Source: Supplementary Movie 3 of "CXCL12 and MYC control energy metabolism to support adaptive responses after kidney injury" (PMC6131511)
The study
The authors destroy part of the pronephric duct (the embryonic kidney tubule) of living zebrafish embryos with a two-photon laser, film what follows, and test which genes and energy pathways matter. During normal development, duct cells migrate collectively from posterior to anterior.

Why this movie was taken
To compare normal collective migration with cell behaviour after injury. The embryo is mounted on its side so that both ducts are seen together by confocal microscopy; one is laser-injured. Cranial is left. The colours fit the cldnb:lynGFP; cxcr4b:H2B-RFP line: green, duct cell membranes; red, nuclei of cxcr4b-expressing cells. Dots and lines are cell tracks, coloured by time (blue early, red late). Ten frames; printed clock 0 to about 1 h 42 min. Scale bar 15 µm. Unsure: the supplied legend names another line (NaK-atp1a1a.4:h2b-gfp), nine hours and injury of the lower duct, whereas the first frame shows the gap in the upper duct.

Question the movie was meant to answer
How do cells on each side of a duct injury move, in direction and speed, compared with cells of an uninjured duct?

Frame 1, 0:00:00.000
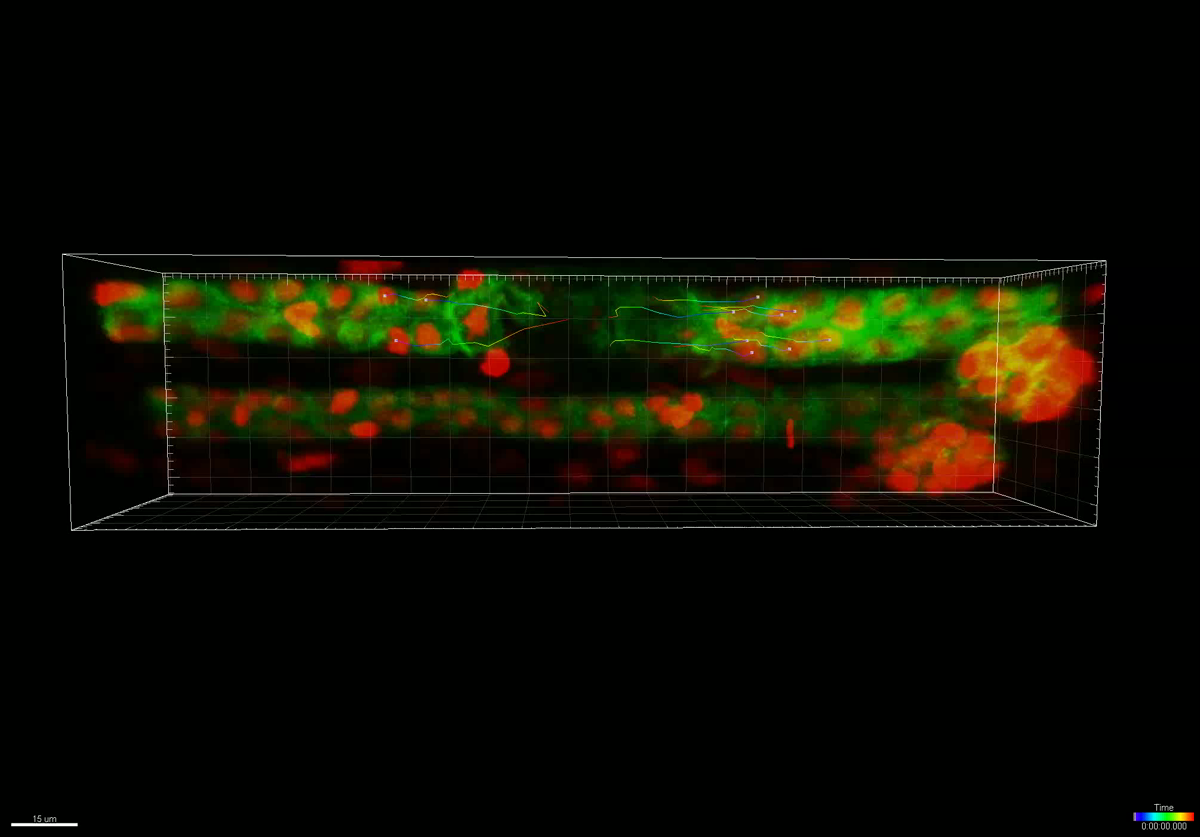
The two pronephric ducts are epithelial tubes that carry filtrate tailward to the cloaca, while their cells crawl collectively the opposite way, toward the head. In earlier zebrafish work this migration depended on luminal fluid flow, with cells staying attached to one another as they moved over the basement membrane. Here cldnb:lynGFP outlines the duct cell membranes and H2B-RFP marks nuclei of cxcr4b-expressing cells. The injury opens free epithelial edges, testing whether cells keep their headward course or turn toward the wound.

At time zero one duct is already interrupted. Membrane signal and labelled nuclei fall away over very roughly 30–40 µm, leaving an anterior and a posterior stump, with faint membrane signal on the posterior side that may be damaged or out-of-focus tissue. The neighbouring duct remains continuous and serves as the internal control, although no tracks are visible on it. A rounded, bright nucleus beside the anterior stump could be an extruded duct cell or a leukocyte. The compact clusters near the posterior end are probably lateral-line neuromasts, which also express these markers.

The tracks are drawn in advance: their early ends lie within the stumps and later ends approach the gap from both sides. They predict convergence, requiring anterior cells to reverse direction, but no movement has yet been seen.

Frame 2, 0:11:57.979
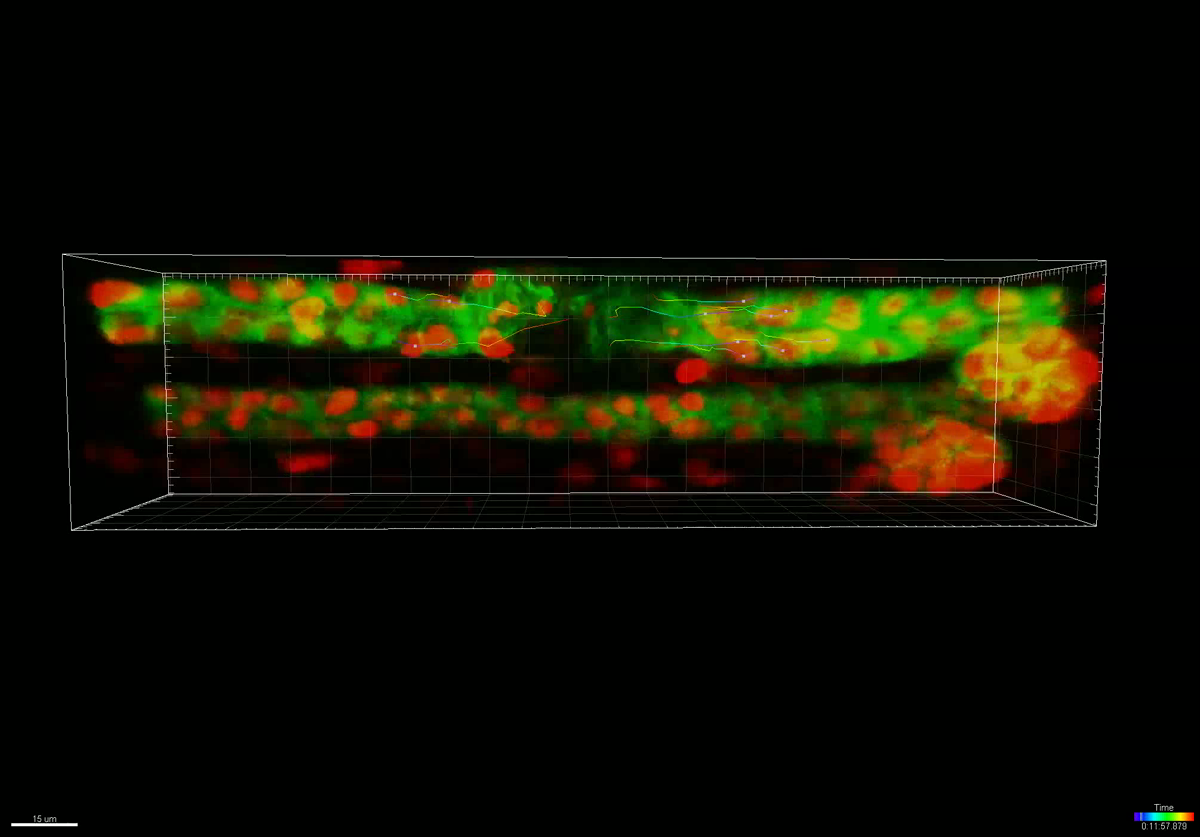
Cells on both sides of the wound are now moving into the gap, so the anterior stump has locally reversed its normal headward course. Over 12 minutes, its tracked nuclei advance tailward by about 2–5 µm, while the posterior nuclei advance headward by roughly 1–6 µm. The most displaced cells on each side reach about 25–32 µm/h. By comparison, recognisable nuclei in the intact duct shift only about 1 µm or less headward, close to the measurement limit.

Anterior membrane signal now lies farther into the gap, consistent with the epithelium advancing as a sheet. Small labelled bodies, about half the width of a duct nucleus, appear near its tip; they could be condensed nuclei of dying cells. Because nuclei well behind the edge also move, this is more than spreading by the front row. Loss of contact at the free edge may have triggered protrusion and pulling through junctions, although neither is resolved; tissue recoil could contribute.

The round nucleus beside the anterior stump may not have gone far: a similarly bright nucleus now overlaps the stump's flank about 3 µm away. Another bright round nucleus lies beside the posterior stump, most simply a different cell, either a leukocyte or an extruded duct cell.

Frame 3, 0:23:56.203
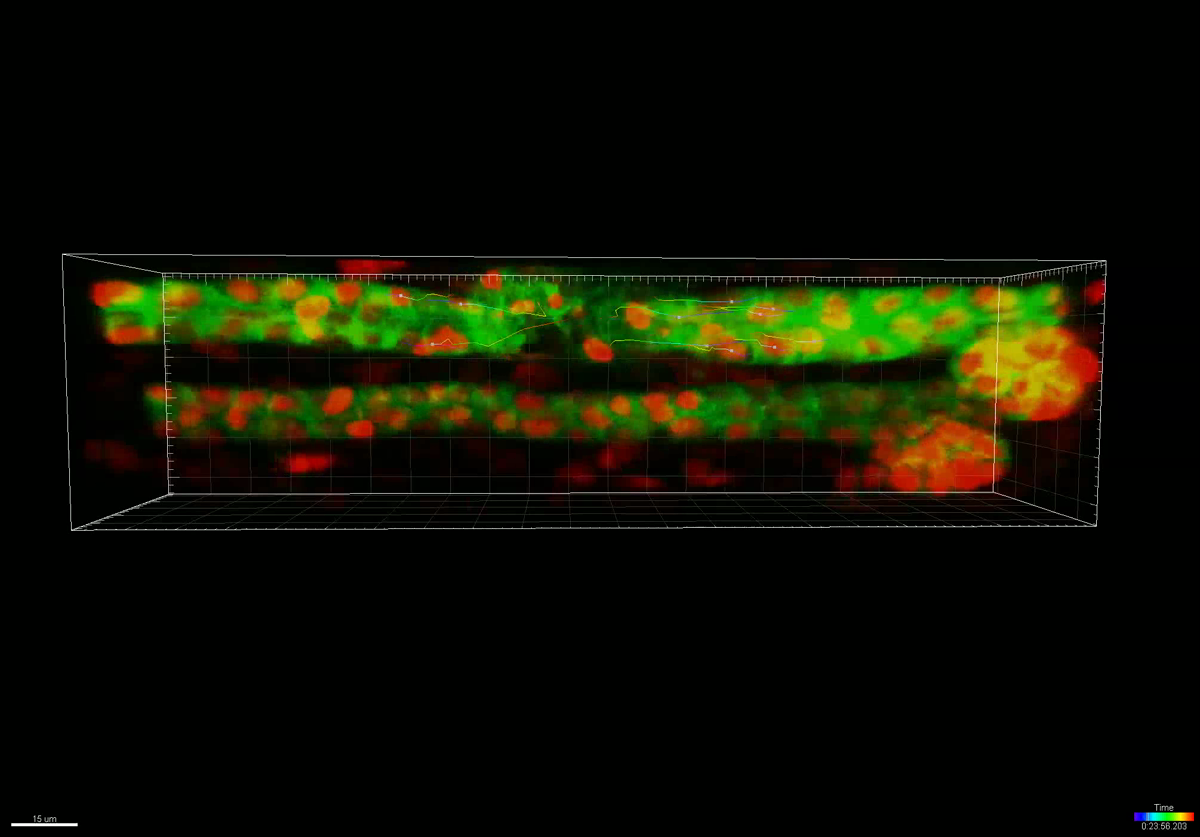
The two stumps keep converging, and a gradient is emerging in which duct cells nearest the wound move fastest and those behind follow more slowly. Posterior to the gap, the two foremost tracked cells advance about 6–7 µm headward (30–35 µm/h), while those behind move 2–3 µm. Tracked anterior cells move 1–4 µm tailward, up to about 20 µm/h, and nuclei farther back shift slightly the same way. Continued motion after 24 minutes makes passive recoil a less sufficient explanation; active crawling at the edge, probably pulling followers through junctions, fits better, though protrusions are not resolved.

The intact duct's nuclei again move headward by only about 1 µm, roughly 5 µm/h; labelled tissue beside that duct does not shift, so this is unlikely to be drift.

The gap has narrowed but remains open. The bright nuclei beside both stumps have left those sites, and one now lies in the gap, another in the posterior stump. Depending on which is which, the moves would be about 17–32 µm, faster than the tracked duct cells, suggesting leukocytes, although identities remain uncertain.

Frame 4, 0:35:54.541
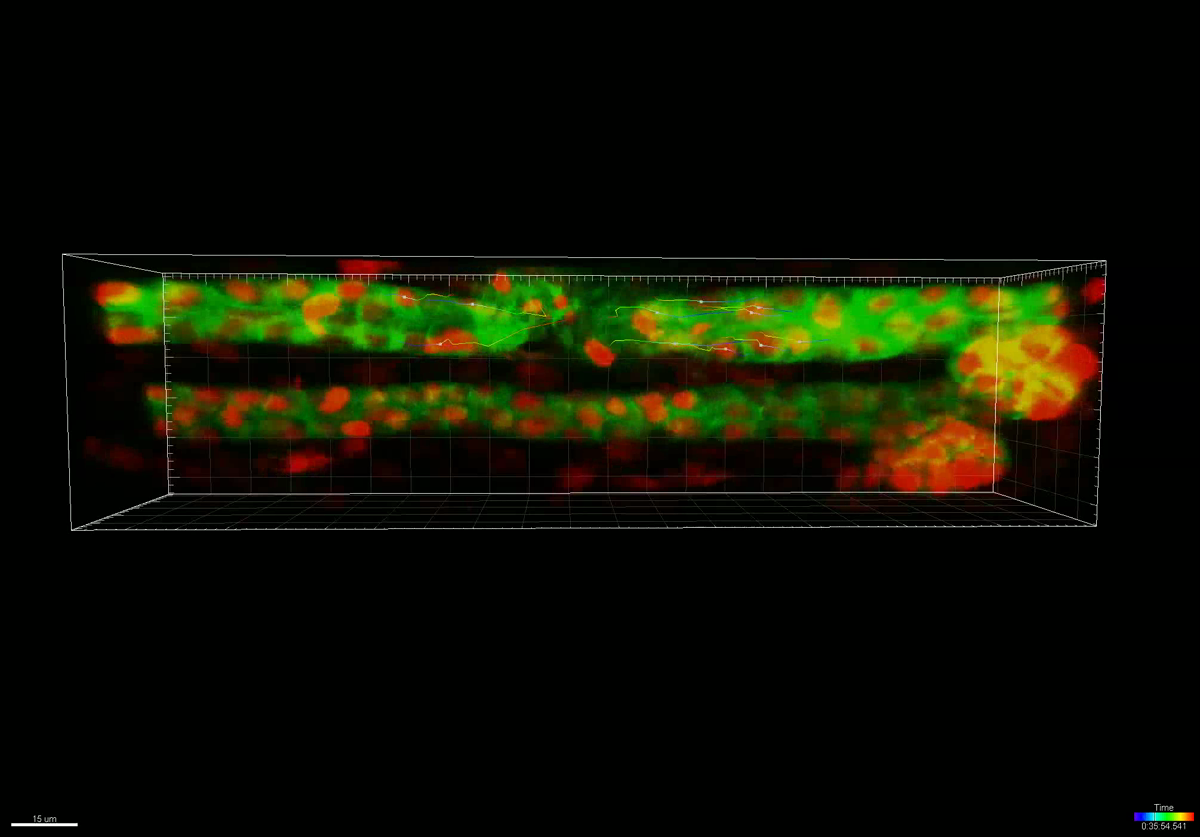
The repair is becoming lopsided: cells of the posterior stump now advance faster than those of the anterior stump. Three posterior tracked cells move about 5–7 µm headward in 12 minutes (25–35 µm/h), while those behind cover 1–4 µm. Anterior tracked cells keep their reversed, tailward course but gain only 1–3 µm (5–14 µm/h). Posterior cells can accelerate along their existing headward course, whereas anterior cells probably pull against neighbours that belong to a headward-moving collective. A delay in rebuilding front-rear polarity explains the lag less well, because the anterior cells already reached about 25 µm/h in the first 12 minutes; polarity is not visible here.

Nuclei of the intact duct again drift headward by about 1 µm, so the acceleration stays confined to the injured duct.

Strong membrane signal now reaches closer to the gap on the posterior side, but the gap remains open. The bright nucleus in the gap and the one in the posterior stump barely move, shifting 1–2 µm against the headward stream. Leukocytes may be pausing at damage, but this lends no new support to the fast movements suggested earlier.

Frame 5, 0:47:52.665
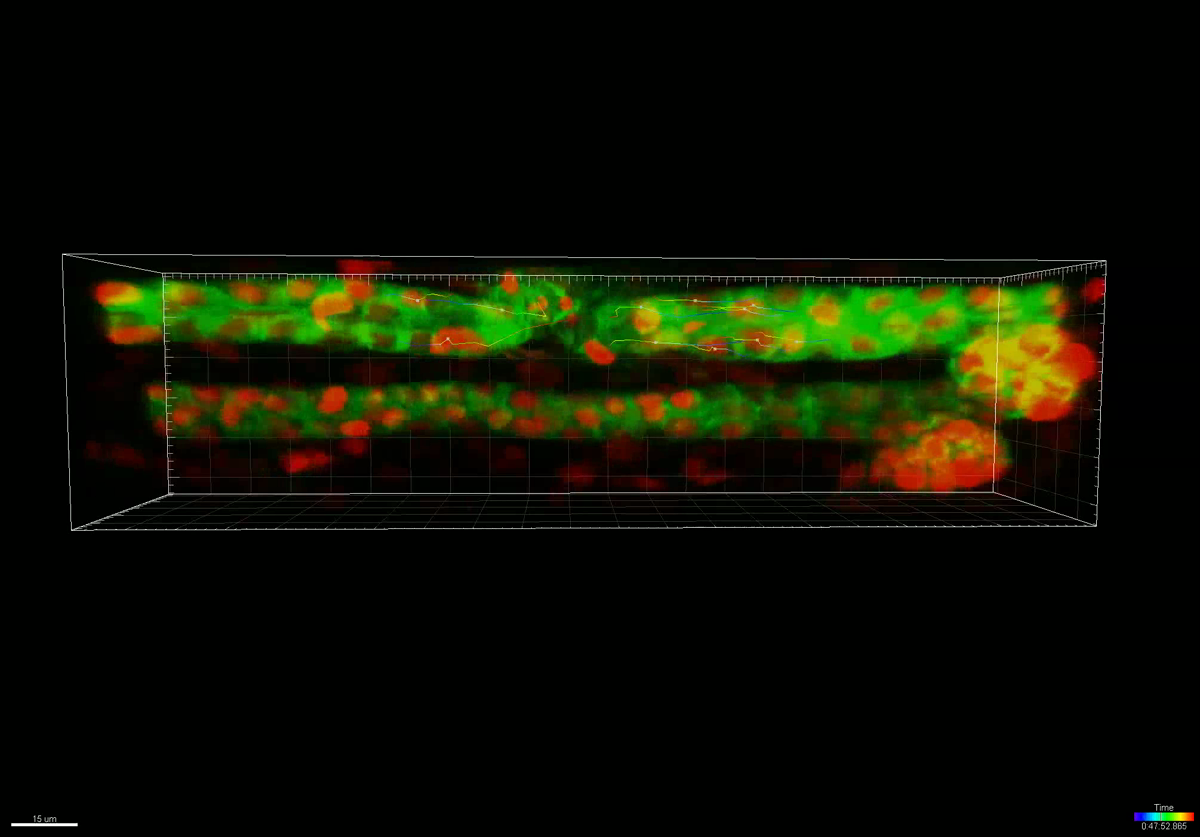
The anterior stump has caught up, so the repair is again driven from both sides. Its foremost tracked cell moves about 6–7 µm tailward in 12 minutes (roughly 30–35 µm/h), while the other two gain about 3 and 1.5 µm. The posterior leaders slow to about 3.5–4.5 µm headward (18–23 µm/h), with followers moving only 1–2.5 µm. The anterior lag was therefore temporary and not a fixed cost of reversing direction. These cells moved fast, slowed and sped up again, which suits intermittent, stick-and-slip crawling better than a single repolarisation delay, although the tracks are few.

On both sides the foremost tracked cells still outpace most of those behind, which stretches the stumps toward the gap and probably loads the junctions between leaders and followers. Nuclei of the intact duct move headward by 1 µm or less.

Only weak membrane signal spans the narrowed gap, so epithelial continuity is not established. The bright nucleus there and the round one in the posterior stump stay put as tracked cells advance, so neither behaves like a migrating leader, though their identity remains unclear.

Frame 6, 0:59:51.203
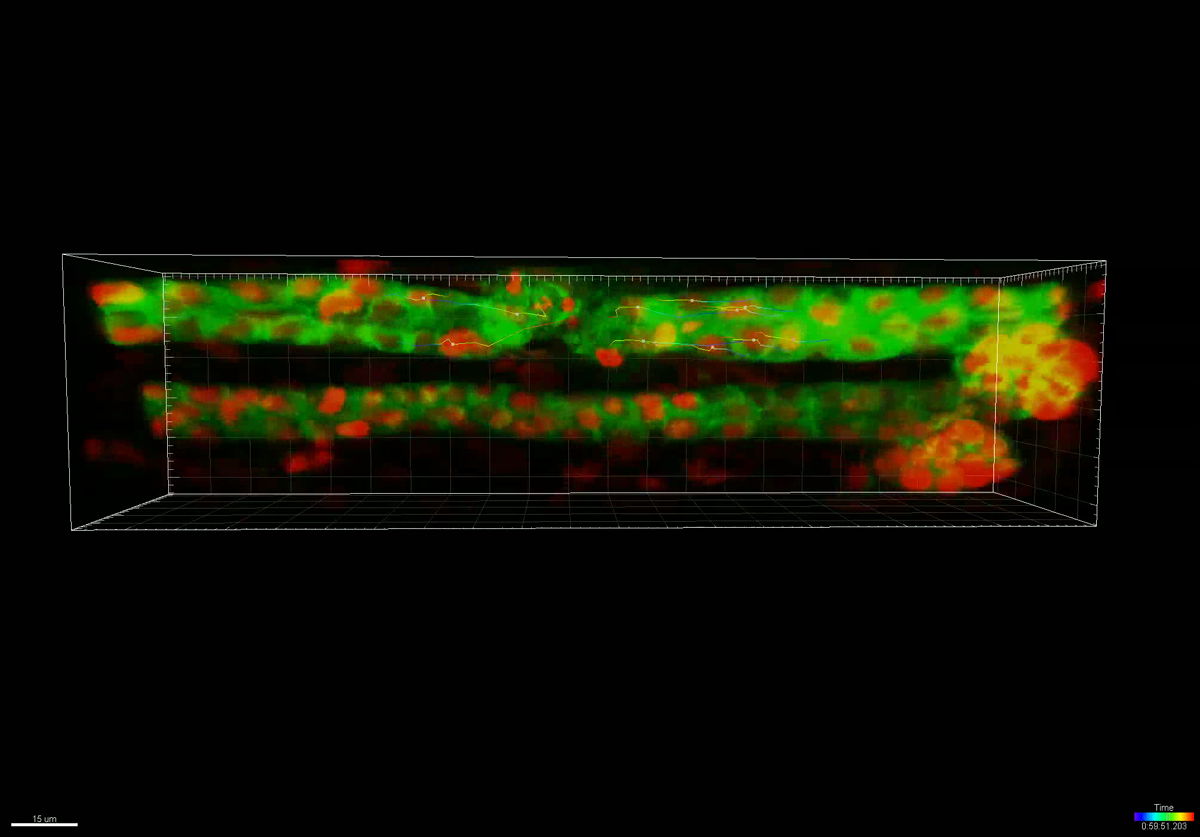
Convergence slows over this interval, most clearly on the posterior side, where the two leaders part company. One nearly halts, gaining less than 1 µm, while the other still moves about 2.5–3 µm headward (14 µm/h); posterior followers gain roughly 0.5–2 µm. Anterior cells keep their reversed course: the leader moves about 3.5 µm tailward (17 µm/h), and the others 1–1.5 µm. Neither side holds a lasting advantage, which favours intermittent advance. The stalled posterior cell may be remodelling adhesions and junctions, or meeting debris in the gap; neither is visible.

Nuclei well behind the anterior edge also shift tailward by about 1–2 µm, while those at the far cranial end barely move, so the reversal fades with distance from the wound. The intact duct again changes by 1 µm or less.

The gap remains open. The round nucleus in the posterior stump shifts about 6 µm, partly tailward and against its neighbours, so it is not carried passively by the epithelium; a leukocyte or a displaced cell remains possible.

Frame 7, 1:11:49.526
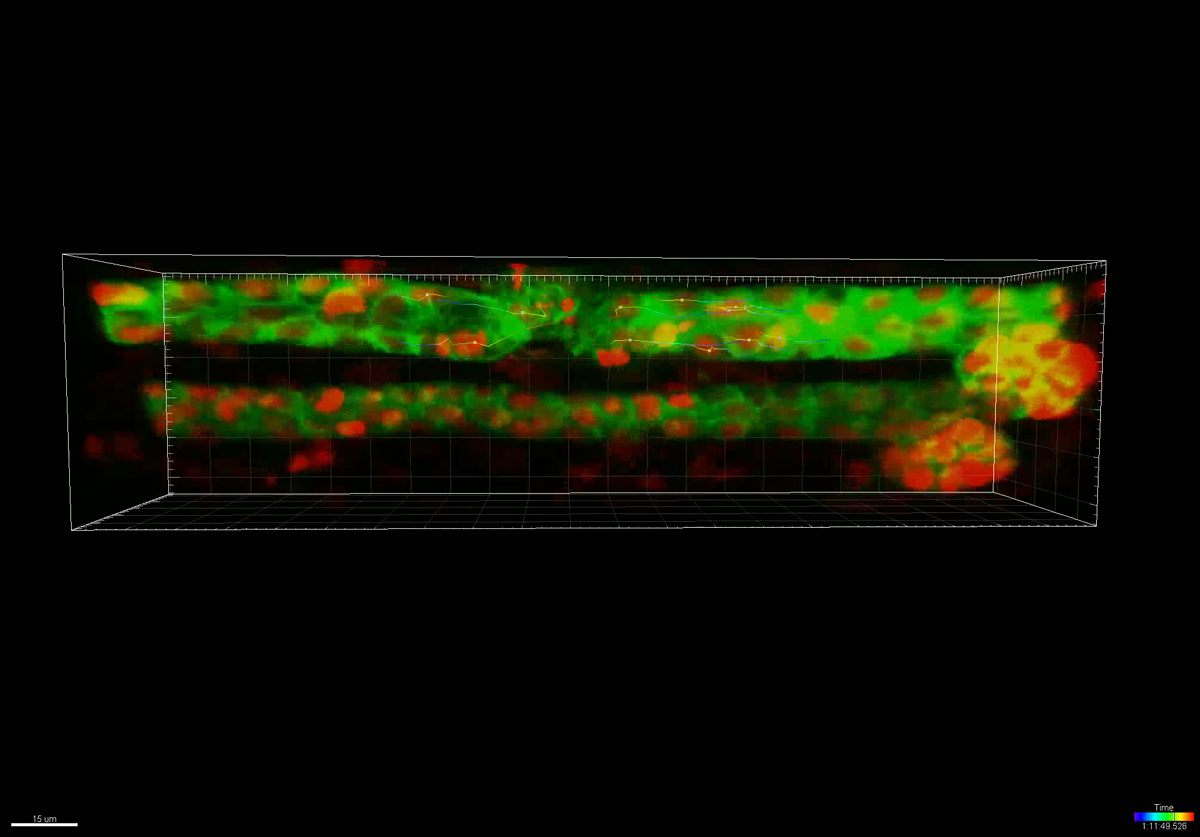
The anterior stump begins to swell while both stumps keep converging. Between its wound end and the cells behind, it widens from about 14.5 to 16.5 µm, its centre loses nearly a fifth of its membrane signal and its walls keep theirs; the posterior stump does neither. Filtrate arriving from the head and trapped above the break would distend the lumen and flatten the wall cells; such obstructive dilatation is common after laser injury of this tubule (PMC4092191). The swelling follows the reversal by about an hour, so pressure is unlikely to have started it.

The stalled posterior leader moves again, about 4 µm headward, and the other keeps going at 3 µm (15–20 µm/h); cells behind gain 1–3 µm. The anterior leader slows to about 1.5 µm tailward (7 µm/h). The foremost tracked cells on the two sides are now about 22 µm apart, down from 28 µm.

One anterior follower's track jumps about 5 µm tailward, but the labelled mass there now resolves into two bodies while its wound-facing border barely moves. Overlapping nuclei separating, division or a track reassignment could explain this.

The anterior epithelium tapers to a sharper membrane-rich edge, but the gap persists. Intact-duct nuclei move only about 0.5 µm headward (2–3 µm/h).

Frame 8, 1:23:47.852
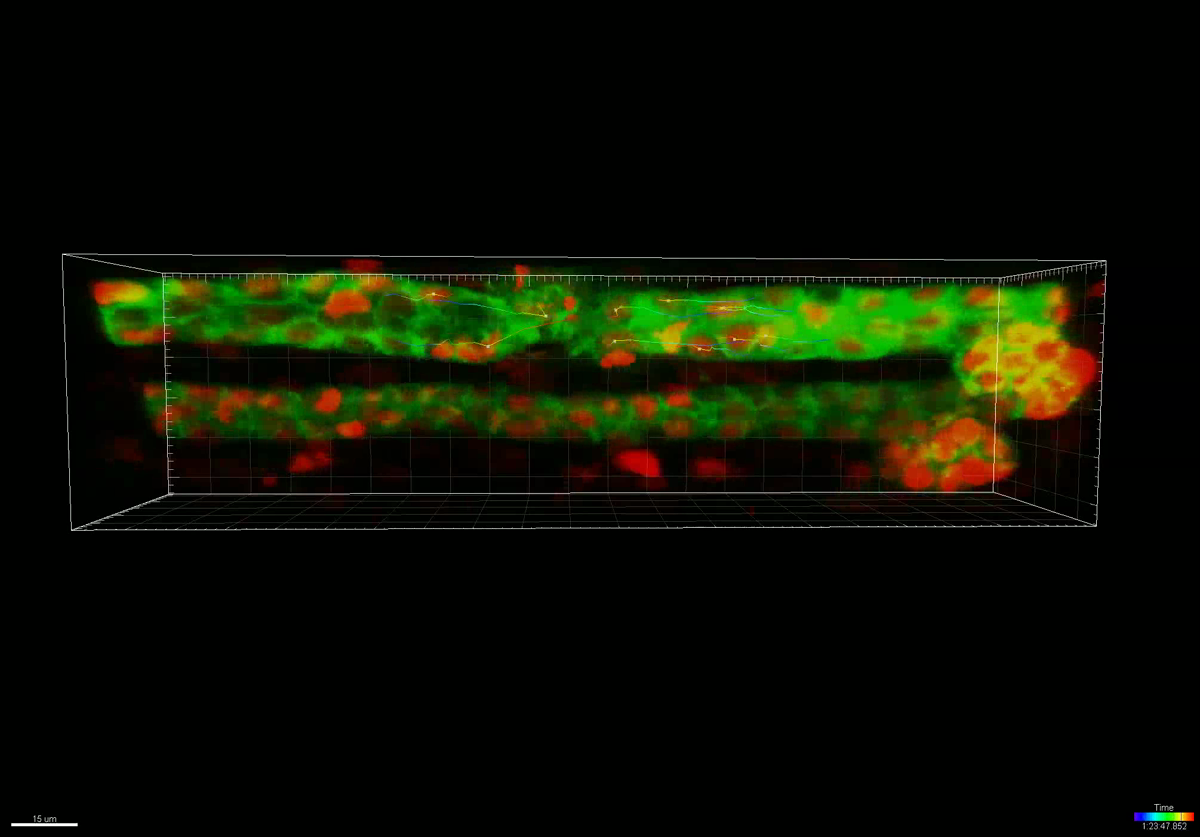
Both stumps keep advancing, and the cells behind the posterior front now keep pace with it. The anterior leader surges about 5 µm tailward (26 µm/h) after its slow phase. Posterior to the wound, one foremost cell gains about 3.5 µm headward (18 µm/h) and the other only about 1 µm. Several posterior followers cover 2–3 µm, weakening the leader-to-follower gradient; strain stored between them may be relaxing as the rear catches up. The foremost tracked cells are now about 16 µm apart, down from 22 µm, but closure is not established.

The other wound-side anterior track moves about 3 µm tailward. A third nuclear lobe now protrudes from the wound-facing side of the lagging cluster beneath the marker, so one cell may be starting to separate from its neighbours.

The anterior stump swells a little more, to about 17 µm across, and its centre dims further, consistent with trapped filtrate stretching the wall. Its wound edge looks less sharply tapered, lending no support to sustained tightening.

The intact duct's nuclei again shift about 0.5 µm headward or less (up to 2–3 µm/h). A bright nucleus appears outside that duct, perhaps a motile leukocyte arriving from another depth.

